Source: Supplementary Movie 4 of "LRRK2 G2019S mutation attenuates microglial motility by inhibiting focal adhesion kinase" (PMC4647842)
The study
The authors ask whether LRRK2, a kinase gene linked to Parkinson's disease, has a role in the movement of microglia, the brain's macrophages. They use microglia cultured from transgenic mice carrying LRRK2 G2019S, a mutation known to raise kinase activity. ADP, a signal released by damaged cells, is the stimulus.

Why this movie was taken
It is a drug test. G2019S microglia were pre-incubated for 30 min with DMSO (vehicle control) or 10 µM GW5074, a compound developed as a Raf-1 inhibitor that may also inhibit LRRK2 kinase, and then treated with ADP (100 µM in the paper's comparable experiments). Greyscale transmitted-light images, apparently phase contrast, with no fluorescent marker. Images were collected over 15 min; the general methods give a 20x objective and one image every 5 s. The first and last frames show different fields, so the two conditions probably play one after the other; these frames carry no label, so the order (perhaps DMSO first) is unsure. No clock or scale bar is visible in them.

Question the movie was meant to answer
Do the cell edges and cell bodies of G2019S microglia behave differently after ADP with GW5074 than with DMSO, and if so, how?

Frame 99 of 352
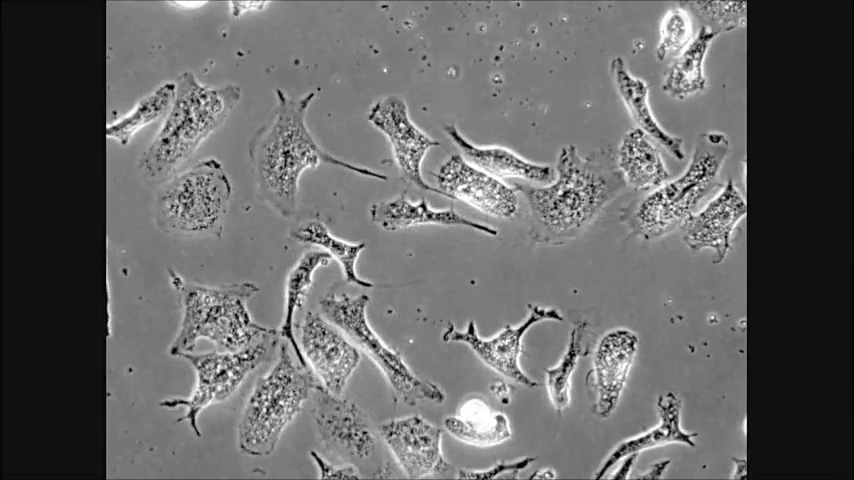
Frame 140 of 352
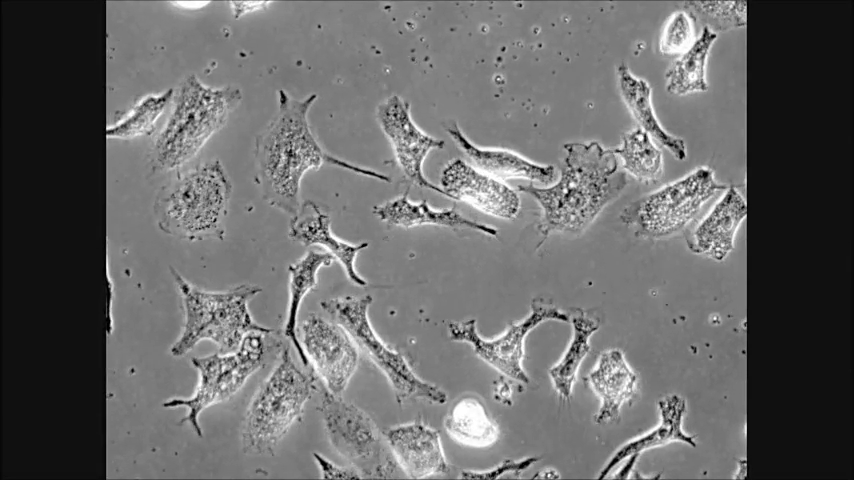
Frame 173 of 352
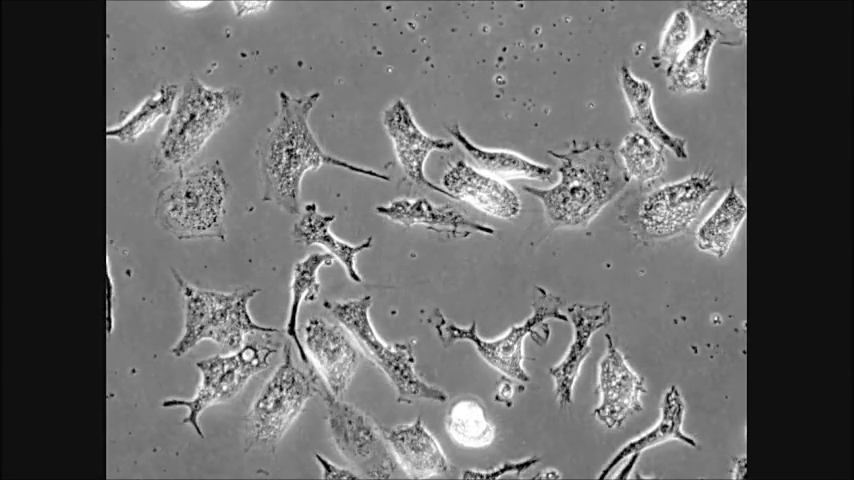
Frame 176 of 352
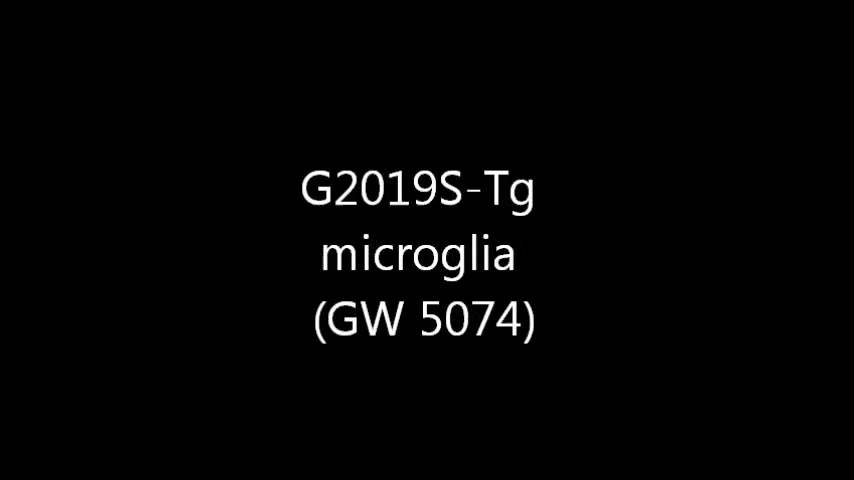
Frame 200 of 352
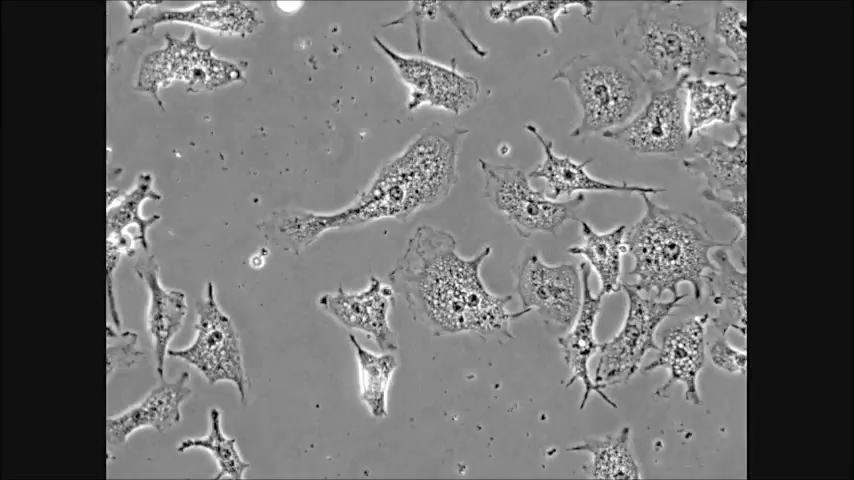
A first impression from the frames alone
DMSO mutant cells do make smooth rounded sheets, but these seem to be lost soon after forming. Seen: the compact cell carries a smooth translucent flap at frames 99-100 that is gone by 109. The branched cell raises a rounded sheet inside its bend at 165 that has folded into a leaf shape by 173. A rounded lobe tops the lower-right process around 119 and is gone by 128. In the GW5074 clip, sheets of similar texture persist for tens of frames. Inference: the conditions may differ less in the ability to build a sheet than in its lifetime or adhesion, which moves the likely drug-sensitive step after actin assembly.

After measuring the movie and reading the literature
Mutant microglia's membrane sheets form but collapse
Microglia with the Parkinson's mutation G2019S do push out thin membrane sheets after ADP, and the ones followed here fold back or collapse; the paper already reports this, and because sheets also spread further with the drug, short lifetime is only part of the difference.

Not tested here: adhesion, actin assembly and retrograde flow are invisible in these phase-contrast movies, and no reliable speed or lifetime comparison over many sheets was obtained. The inference that the drug acts after actin assembly therefore stays open.

Microglia sense ADP from damaged cells and push out flat lamellipodia. The first reader noticed that vehicle-treated G2019S cells do make smooth rounded sheets, and suggested that they lose them rather than fail to build them.

The observation holds: 3 of 3 named flaps are real. The compact cell's flap appears near frame 97 and is folded by 106-109. The sheet in the bend rises at 162-164 and is still folding when the clip ends. The lobe on the lower-right process lasts from about 116 to 122. All three look like ruffles. Three larger sheets were missed: a fan and two sheets of the right-hand cell, present early in the DMSO clip, collapse slowly, one lasting at least 75 file frames. So 'soon lost' fits the flaps, not every DMSO sheet. Drift, repeated frames and a brightness jump were checked and do not create these events.

The interpretation holds in part. Three of three GW5074 sheets traced by eye stay to the end, though other edges in that clip rise and fall. Over all sampled edges, grouped into cell-sized neighbourhoods, outward motion occurs in 12 of 26 DMSO and 19 of 31 GW5074 groups. That modest gap suits the reader's view that mutant cells can start sheets. But the amount of outward motion is 4- to 5-fold lower in DMSO (p=0.019; 0.010 and 0.022 at other thresholds), while inward motion does not differ (p=0.54). Extent changes as well as survival.

The contrast repeats in both other movies opened: 13 of 23 mutant against 25 of 30 normal groups, and 5 of 13 DMSO against 7 of 8 GSK2578215A groups. In neither is inward motion significantly different, which also speaks against a retraction-only account.

The source paper reports the core finding. Mutant cells form lamellipodia that rapidly shrink and short protrusions that are immediately retracted (plotted in Fig. 1). For this drug test it plots protrusion up and retraction down (Supplementary Fig. 8); with GSK2578215A only protrusion rises (Fig. 8). A FAK inhibitor mimics the defect (Supplementary Fig. 4), which fits an adhesion cause without proving it. Outside this paper, protrusions that retract within minutes for lack of attachment are known in Nudel-depleted cells, and separate measurement of speed and persistence is established.

What is left is small: the folding of the flaps, and large DMSO sheets that collapse slowly. The finding is real but already in the source paper.

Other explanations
(a) Survival only, building ability intact (the reader's reading). For: many DMSO neighbourhoods do move outward (12/26, or 17/26 at the lower threshold), and one DMSO sheet extends as fast by eye, about 1.2 px/frame, as three GW5074 sheets, about 0.8-1.1. Against: outward share is 4- to 5-fold lower, inward share is not raised, and the paper's protrusion distance also rises with the drug. Similar edge speed would not prove intact assembly, since edge speed is assembly minus retrograde flow (established knowledge). About 15%.
(b) The named flaps are ruffles rather than failed lamellipodia. Folding and thick rims fit 3 of 3 late flaps; the 3 large flat sheets do not fit. As a description of the three flaps, about 65%; it does not explain the loss of the large sheets. No test of substrate contact is possible here.
(c) Off-target or baseline effect of GW5074: treated cells look flatter from the start and it is a Raf-1 inhibitor. Against: GSK2578215A gives a similar picture. About 12%.
(d) Field choice, timing or drift: one field per condition; drift removed, and the pattern repeats in two other movies. About 3%.

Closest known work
PMC4647842 (source, opened): same phenomenon, same cells, same drug test. What is left is only that the late flaps fold as ruffles and that some DMSO sheets are large and slow to collapse.
PMC2684528 (opened at passages), nearest outside the source: Nudel-depleted cells with active Rac protrude but retract within a few minutes, read as lack of stable attachment, with FAK and paxillin involved. Same logic; different cells and gene, and there excess FAK weakens nascent adhesions, opposite in direction to the source's model.
PMC7239657 (opened at passages): measures protrusion rate and persistence separately, finds they can be uncoupled, and cites lamellipodia prone to lifting rearward in ruffles; no LRRK2 or microglia.
PMC8266394 (opened at passages): Cas-BCAR3 control of lamellipodia and ruffling; general link.
PMC7397110 (opened at passages): LRRK2, EPAC-1 and macrophage motility, offering Rap1 as an alternative to FAK; no sheet dynamics seen in the passages.
PMC3086868 (abstract only): low adhesion gives variable protrusion and retraction in keratocytes.

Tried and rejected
Filled-texture footprint: merged neighbours and filled gaps, not used. Automatic edge tracing: lost faint GW5074 sheets and jumped. Its results are rejected, but they did not favour the reader or me on lifetime: half-height lifetime 16 (DMSO) vs 15.5 (GW5074) frames, fraction losing over half 0.57 vs 0.56. Per-line '7-fold' outward difference: replaced by the grouped test, which gives 4- to 5-fold and a modest difference in groups with any outward motion. The structure-tensor measure read a synthetic 1 px/frame edge as 0.99, but the control edge was bright and isolated, so it does not prove sensitivity to faint sheets. Groups are distance clusters of 50 px, not outlined cells. Seven searches listed no paper that separates sheet speed from lifetime in LRRK2 microglia, judged from titles and abstract openings.

